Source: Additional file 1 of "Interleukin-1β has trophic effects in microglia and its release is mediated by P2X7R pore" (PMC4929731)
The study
The authors transfect primary hippocampal cultures from newborn rats (postnatal day 2-5) with the ATP-gated receptor P2X7R, either wild type or a point mutant (G345Y) that works as a channel but does not form the large pore. They compare microglial activation, vesicle traffic and the cytokine IL-1β between the two.

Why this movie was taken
It is the live recording of activated microglia expressing wild-type rat P2X7R fused to EGFP, loaded beforehand with FM1-43, a dye used to follow membrane and vesicle traffic and reported to stain lysosomes. The P2X7R agonist BzATP (100 µM) is applied at the start of the movie. Single panel, shown in green; the paper does not say how far EGFP and FM1-43 each contribute to this signal. Confocal time series of live cells in HEPES buffer at room temperature, 100 images, one every 15 s, 24.75 min in total. No clock or scale bar is visible in the first and last frames.

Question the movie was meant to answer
Does the fluorescence in and at the edge of these cells change after the agonist, and if so when, where and in what form?

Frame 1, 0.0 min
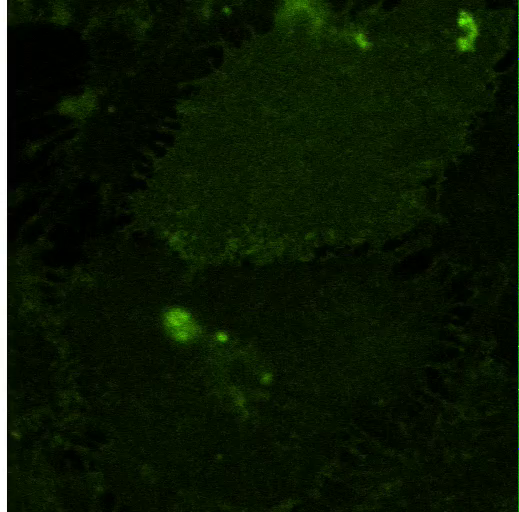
Activated microglia, spread flat on the culture surface, are about to have their P2X7 receptors opened. P2X7R is an ATP-gated cation channel that responds to the high extracellular ATP of damaged tissue. Other work shows that its opening lets Na⁺ and Ca²⁺ in and K⁺ out, and that in microglia and macrophages this can trigger IL-1β release, lysosome exocytosis, membrane blebbing and vesicle shedding. BzATP stands in for ATP here, and the wild-type receptor can also form the large pore. The experiment asks whether membrane and vesicle stores are redistributed once it opens.

At the start, the cells look well spread and quiet. The upper cell has a faint, nearly even signal across its broad thin sheet, and short spikes along its margins, probably filopodia or adhesion fibres, still hold it to its surroundings. Its lower edge is slightly patchy, perhaps from ruffled membrane or small vesicles. The strongest signal is in a few compact bodies, including a large round one and smaller spots in the dimmer region below. These are probably FM1-43-loaded endosomes or lysosomes, although internal P2X7R-EGFP or adherent debris could look the same. No cell edge shows obvious large blebs, so this frame is the baseline for any response.

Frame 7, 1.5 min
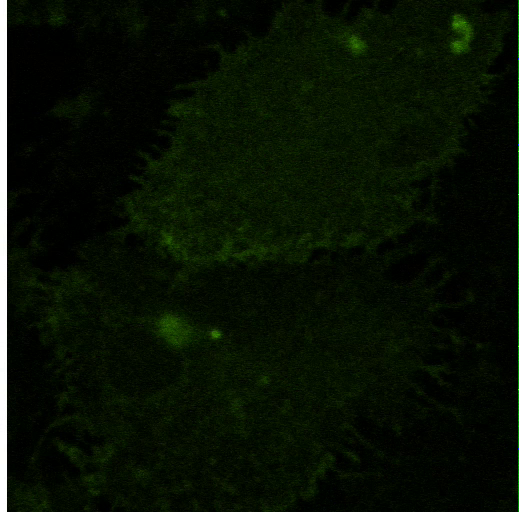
The microglia show no clear response to P2X7R opening in the first 90 s: they stay spread, their marginal spikes still reach outward, and no edge has blebbed or gained a bright rim. The receptor gates within milliseconds to seconds in other work, so ion flux may already be under way, but membrane and vesicle traffic lag behind it or are not visible here.

Signal instead falls everywhere. By 1.2 min the faint sheets of the surrounding cells lose about a third of theirs and the upper cell about 15%, so FM1-43 is probably leaving surface membranes, or bleaching. The compact bodies fade too, then the large one drops by more than a third between 1.2 and 1.5 min. Lysosome exocytosis could release dye this way, but a focus shift toward the substrate is more likely: the other bodies drop at the same moment, the large body blurs, the whole field jumps sideways, and the lower cell's thin margin and spikes sharpen.

The dim region below the first cell now proves to be a second spread cell, with a dark oval beside the large body that is probably its nucleus.

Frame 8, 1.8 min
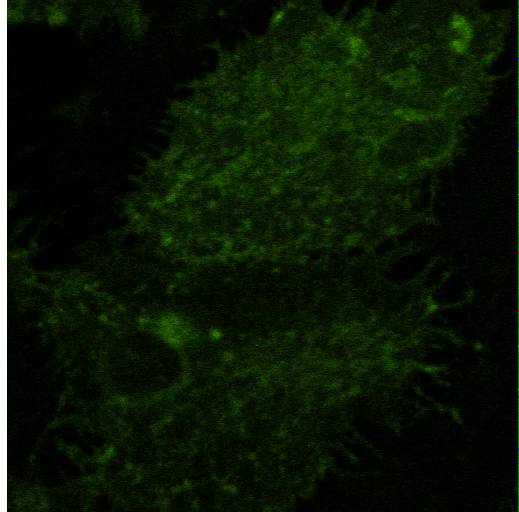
Both microglia now show much stronger signal through their cell bodies, up by about three quarters within 15 s. This is the first change large enough to be a P2X7R response, but its cause is unsettled. The upper cell's even sheet becomes mottled and net-like, and the lower cell gains similar spots and strands, as if endomembranes or a folded surface were labelled. Each nucleus stands out more clearly as a dark oval with a brighter border.

FM1-43 may be reaching internal membranes through open receptors: it enters the cytoplasm through several non-selective cation channels, including P2X2 (PMC1779769), though that is not evidence for P2X7. Changes in the plasma membrane could instead increase its fluorescence. Focus alone is a weaker explanation, because the sideways jump came one frame earlier and the field now holds still, and because some faint cells beside these two keep fading rather than brightening. The jump could have been a disturbance of the bath, so agonist may have reached the cells only then, but that is a guess. The compact bodies persist, and no edge has blebbed or clearly retracted.

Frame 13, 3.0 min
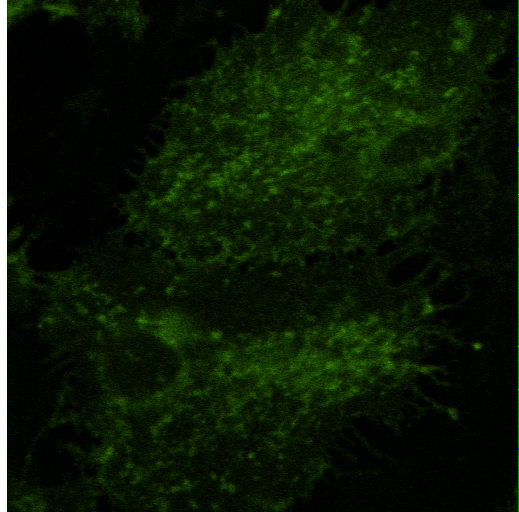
The two microglia part company in timing: the upper cell's gain in signal is almost complete by about 2.5 min and then holds level, while the lower cell goes on brightening to 3.0 min. The signal gathers into a denser pattern of spots and short strands, strongest in the upper cell's central sheet and in the lower cell between its nucleus and the spiky margin. The thin strip between these two regions stays dark, and the upper cell's edge beside it even dims slightly, so a uniform gain across the plasma membrane is unlikely. FM1-43 is more probably building up in endomembranes, or P2X7R-EGFP and dye are clustering in membrane folds or vesicles near the substrate.

A very faint cell next to the upper nucleus also roughly doubles its signal over this interval, later than the other two, while faint cells elsewhere keep fading. A shift of focus would not give each cell its own onset, so cells probably differ in how many receptors they carry or how soon the agonist reaches them. The compact body in the far corner of the upper cell dims while gaps along the cell boundary sharpen, so some focus change remains. The spots mostly brighten in place, with no clear stream toward the edge. The spikes still hold, and no edge has blebbed or clearly retracted.

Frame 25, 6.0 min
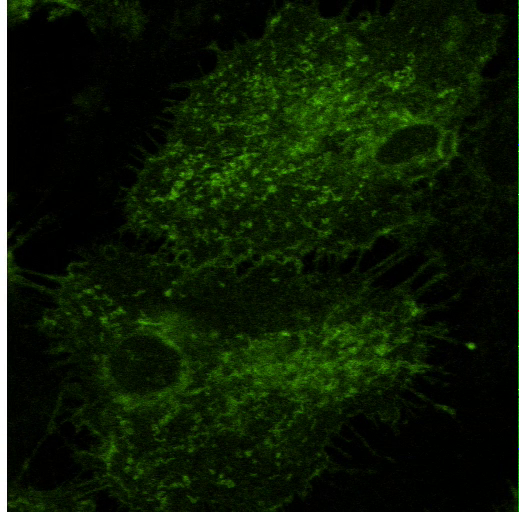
Both microglia keep loading their internal membranes, and their edges now begin to loosen. After a pause until about 4 min in the upper cell, the scattered spots and short rods brighten progressively and mostly in place, and the rim of each nucleus becomes sharply outlined while its interior stays dark. That fits FM1-43 reaching the nuclear envelope and other endomembranes, perhaps through open P2X7R, although receptor-EGFP in the endoplasmic reticulum would label the same structures. Nuclear rims and cell margins sharpen together, so better focus may contribute.

The lower cell is the first to contract measurably: the cytoplasm at its spiky end slides toward the nucleus by about a tenth of a nuclear width, while the nucleus itself stays put. The upper cell's cytoplasm beside its nucleus starts inward from about 4.5 min, and the gaps between the two cells widen below that nucleus, leaving long parallel strands across them. These are probably retraction fibres left by local contraction, possibly driven by Ca²⁺-dependent actomyosin. Small scallops and rings line this border by 6.0 min, perhaps vesicles, folds or tiny blebs. Both cells remain broadly spread, with no large blebs or visible shedding.

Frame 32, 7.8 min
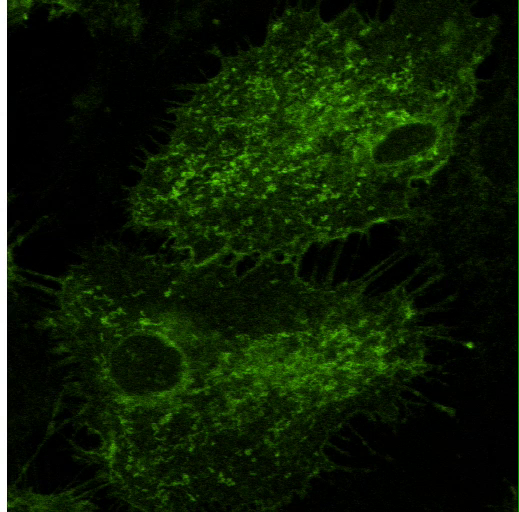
The upper microglia is now clearly pulling its margin inward and building a continuous membrane rim, the firmest edge response so far. Over this interval its border facing the lower cell draws back, by about an eighth of a nuclear width where it moves most, and the gap between the cells opens around several straight retraction fibres that still tether them. The border brightens into a line, and a similar line forms along the side nearest the nucleus. Ca²⁺-dependent actomyosin contraction probably drives this. The brighter rim could be folded, thickened edge membrane, or added P2X7R-EGFP or FM1-43, and the single signal cannot separate these.

The small rings noted earlier along this border now look more like holes between attachment points than blebs, because their centres are as dark as the gap and some widen or merge into it.

Internal spots and rods brighten further, mostly in place, with no visible stream feeding the rim. The lower cell keeps a broad outline, though its spiky end continues to creep toward the nucleus. Its nuclear outline sharpens, but all fine detail in both cells sharpens at once at 7.5 min, so that step is probably focus. Neither cell visibly sheds vesicles.

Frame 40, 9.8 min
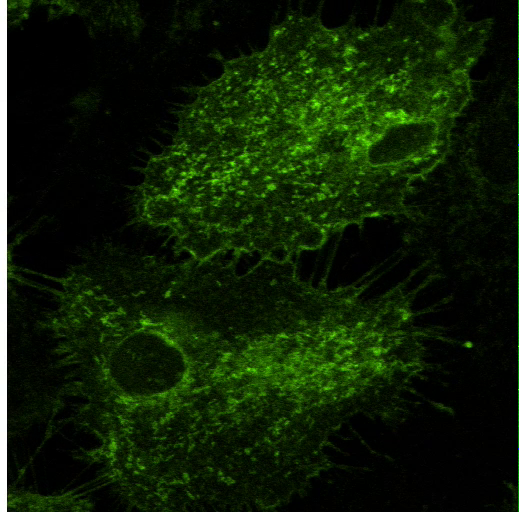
The upper microglia keeps contracting, and the retraction now involves most of its perimeter, not just the border facing its neighbour. Its far end and the margin beside the nucleus both draw inward over two minutes, while thin spikes and long retraction fibres still tether it. A brighter rim now runs almost continuously along the nuclear side, as expected if the thin sheet is thickening or folding as it withdraws.

In the last 15–30 s this cell also gains small rounded outlines: a lobe bulging into the gap and a ring near the outer margin away from its neighbour. Unlike the earlier holes, the lobe's interior is as bright as cytoplasm, so these could be the first small blebs, although a rounded lobe left between attachments or a vacuole would look similar.

Spots and rods sharpen in place, including a patch against the nucleus, possibly Golgi or endosomes, with no visible stream to the rim. The lower cell keeps its broad outline, but its spiky end still slides slowly toward the nucleus, so both cells are under tension. Neither visibly sheds vesicles.

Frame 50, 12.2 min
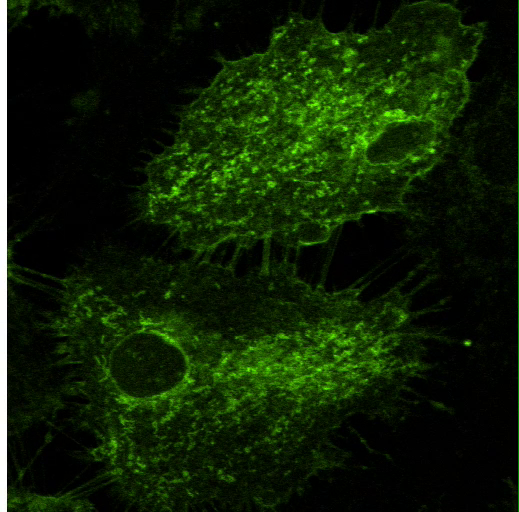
The upper microglia is now detaching its thin margin from the neighbour and forming smooth, rounded edge lobes. The dark holes along the shared border merge step by step between about 10 and 12 min, leaving a smoother edge hung on several parallel retraction fibres. That supports the earlier reading that the holes were gaps between adhesions giving way under contraction.

The lobe facing the gap persists for over two minutes as a bright-edged, nearly closed oval, and the ring at the outer margin gives way to a broad, smoothly outlined bulge holding few spots. Both fit blebs, where membrane lifts off a weakened cortex and organelles lag behind, but broad lobes of spreading membrane could look similar. A smaller ring also appears inside the margin near the nucleus, perhaps a vacuole or bleb.

The lower cell now changes its edge too. Between two of its fibres, on the side away from the upper cell, a faint veil of membrane pushes into the empty space from about 11.5 min, and a small bright ring sits on the margin nearest its nucleus from about 10.8 min. Either could be a bleb, or a small lamella or fold. Its strands otherwise persist, and its spiky end has drawn in by roughly a quarter of a nuclear width since the signal first rose. Neither cell visibly sheds vesicles.

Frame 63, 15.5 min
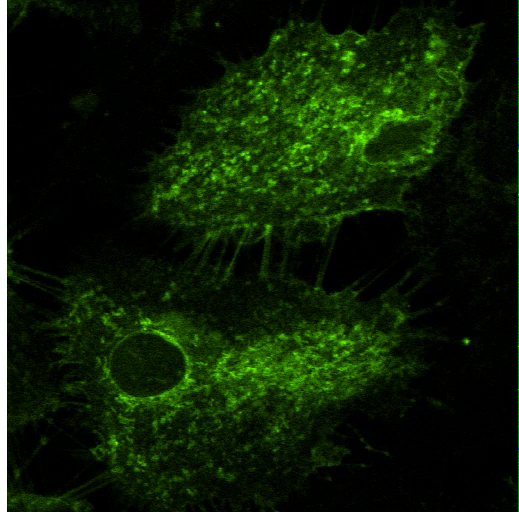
The upper microglia partly takes back its smooth lobes, and its retraction slows. The bulge at its outer margin loses its bright outline and pulls in on the side nearest the nucleus, mostly within about a minute, but it does not vanish: a broad, dim, organelle-poor lobe stays there, its outer limit beyond view. The lobe facing the gap sinks more gradually until only a faint flap remains among the retraction fibres. If these were blebs, actomyosin probably rebuilt beneath the membrane and pulled it back; bleb retraction typically takes 1–2 min in other cells (PMC4632591), so the slower gap lobe may be a withdrawing lamella. No detached vesicle appears in the gap.

The small ring near the nuclear side stretches into a narrow loop, which favours a deformable membrane fold or collapsing vacuole.

The lower cell goes the other way: its new lobe fills and brightens until about 13.2 min, becoming a flat, ragged-edged flap between fibres, and then holds. That looks more like a ruffle or small lamella than a round bleb.

Internal signal reaches its highest level at about 13.5 min in both cells and then begins to fall, and the upper cell's bright rim weakens. Uptake has therefore stopped outpacing loss or bleaching, though a slight focus change may contribute as spots blur.

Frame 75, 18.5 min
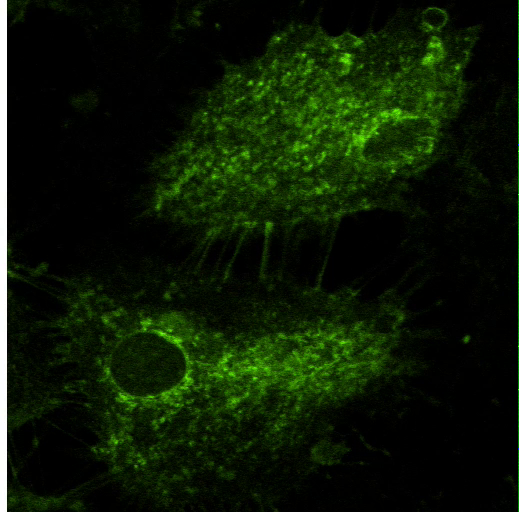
The upper microglia now forms the clearest bleb so far, about 17 min after its P2X7 receptors were opened. On the dim lobe that remained at its outer margin, an arc appears at 17.2 min beside a bright compact body and closes into a ring by 17.5 min. Over the next minute it grows to a smooth circle rather more than a quarter as wide as the lower nucleus. Its membrane outline and dark, organelle-free interior fit membrane detaching from the cortex and being inflated by cytoplasmic pressure, probably helped by Ca²⁺-dependent actomyosin contraction and cytoskeletal weakening. A vacuole within the lobe or a vesicle about to be shed could look similar, but no release is visible. The nearby compact body persists, so there is no sign that it emptied to supply the membrane.

Beyond the lower cell's margin nearest its nucleus, a small round body appears on the retraction fibres at about 17.5 min and becomes a short beaded cluster by 18 min. It could be a bleb on a fibre, or a shed vesicle or debris that settled there; its source is not visible.

Elsewhere the upper cell largely holds its contracted outline. Spots, strands and margins dim gradually in both cells; because this is shared, bleaching or focus drift is likelier than release of membrane cargo.

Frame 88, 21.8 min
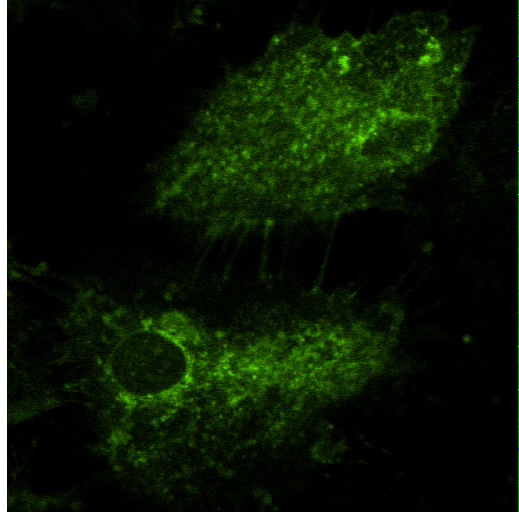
The upper microglia's bleb does not pinch off; it flattens and sinks back into the dim lobe on which it rose. The ring turns oval and dims from about 19 to 20 min. The lobe around it was already there and does not spread; its limit becomes traceable from about 20.2 min as a thin curved outline, probably because its outer edge has drawn back into view or come into focus. The membrane has therefore probably reattached to a rebuilt cortex rather than lifting over a wider stretch. The lobe stays dim with a few small spots, and the compact body beneath it persists, so neither shedding nor emptying of that body is evident.

A small round body also appears at 20.0 min at the end of fine fibres between the two cells, within one 15 s interval and with no visible precursor, and stays there. With the cluster that appeared earlier on the lower cell's other fibres, it could be a bead or bleb on a fibre, or a vesicle that drifted in; its source is not visible.

The upper cell's internal strands give way to rounder, blurred spots. Because substrate-level spikes fade while the large body beside the lower nucleus sharpens, the focal plane has probably risen, so this and the dimming need not mean vesicle loss.

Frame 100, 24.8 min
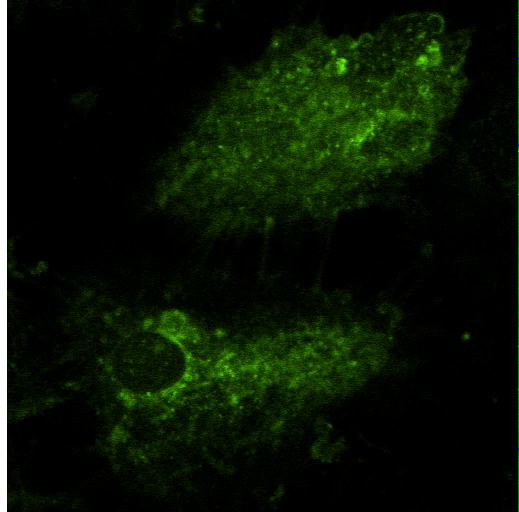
The upper microglia is still blebbing as the recording ends, with small membrane rings now at more than one site. A new ring takes shape at the outer corner of the broad lobe between about 22.2 and 23.2 min, brightens, and persists as a closed circle with a dark centre. Farther along the same margin a low scallop, present since about 21 min, rounds up by about 23 min into a small dome that stays attached. Both fit renewed local detachment of membrane from the cortex, though vacuoles would look similar, especially a third ring that appears inside the cell near the nucleus from about 23.2 min. None is seen to detach.

The retraction fibres and internal spots fade gradually while the large body beside the lower nucleus resolves into a rim, which supports a rising focal plane over fibre breakage or vesicle release. It could also be bringing some rings into view. The lower cell keeps its ragged flap.

Overall, internal signal rose within two minutes. Both cells then contracted, the upper along most of its edge and the lower mainly at its spiky end, and clear round blebs came later, in the upper cell. Some faint neighbours in the same bath never gained signal, which ties the response to particular cells, but without an agonist-free control P2X7R is the likely rather than proven cause.

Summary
Activated microglia use P2X7R to sense the high extracellular ATP of damaged tissue. In other work its opening admits Na⁺ and Ca²⁺, releases K⁺ and can remodel membranes and the cytoskeleton. Here two spread cells faded slightly with the rest of the field, then their internal signal rose sharply at 1.5–1.8 min. The upper cell paused from about 2.5 to 4 min and the lower did not; both then brightened, mostly in place, to a peak at about 13.5 min, roughly three- to fivefold above 1.5 min in their central regions. FM1-43 probably reached endomembranes, although receptor-EGFP and focus may contribute.

Both cells contracted, probably through actomyosin. The lower cell's spiky end slid toward its nucleus from about 3 min, by roughly a quarter of a nuclear width at 12 min. The upper cell's edge loosened by 6 min and withdrew strongly from 7.8 min, leaving retraction fibres and a bright rim. It formed smooth lobes from about 9.8 min; the one facing the gap sank by 15.5 min, but the one at the outer margin only lost its bright outline and shrank. On that dim lobe a ring, probably a bleb, grew at 17.2–18.5 min and sank back, and others followed to 24.8 min. The lower cell raised a ragged flap at 11.5–13.2 min, which stayed. No vesicle was seen detaching. Late dimming probably reflects bleaching and a rising focal plane.

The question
The movie answers this partly. Fluorescence changes inside the cells first: spots, strands and nuclear rims gain signal after 1.5 min (1.8, 3.0 and 9.8 min frames). At the edge, mainly in the upper cell, a bright rim forms by 7.8–9.8 min and weakens by 15.5 min. Lobes and then small rings follow, clearest at 17.5–18.5 and 23.2–24.8 min. Focus alone does not explain the internal gain: it lasted for minutes, and a faint neighbour brightened later, at 2–3 min, while others only faded. The movie cannot separate EGFP from FM1-43, show vesicles feeding the edge or prove release. Two small round bodies appear on fibres at 17.5 and 20.0 min, but their source is unseen. There is no agonist-free control.

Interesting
1. The nuclear rims become labelled while the nuclear interiors stay darker than the cytoplasm. FM1-43 may enter the cytoplasm through open P2X7R and reach the nuclear envelope without endocytosis; it passes through P2X2 and some other cation channels in other work (PMC1779769). Confidence is moderate to low, since ER receptor-EGFP and focus could mimic it. Imaging FM dye with untagged receptor, the G345Y mutant and a P2X7R antagonist, in z-stacks, would test it.

2. Cells in one bath respond differently: two brighten strongly, a faint neighbour weakly and later, and others only fade. Receptor level may set this. The difference is clear; its cause is a guess. Measuring receptor-EGFP in each cell before loading dye, with Ca²⁺ imaging and an antagonist, would test it.

3. Rings rise and sink back at one organelle-poor lobe of the upper cell. The cortex may be locally weak there, so membrane lifts repeatedly without shedding. In other work P2X7R causes blebbing and shedding in murine microglia but no blebbing in human microglia (PMC6247771). Confidence is moderate that these are blebs, since vacuoles look similar. An F-actin reporter in z-stacks, with ROCK inhibition, would test it.

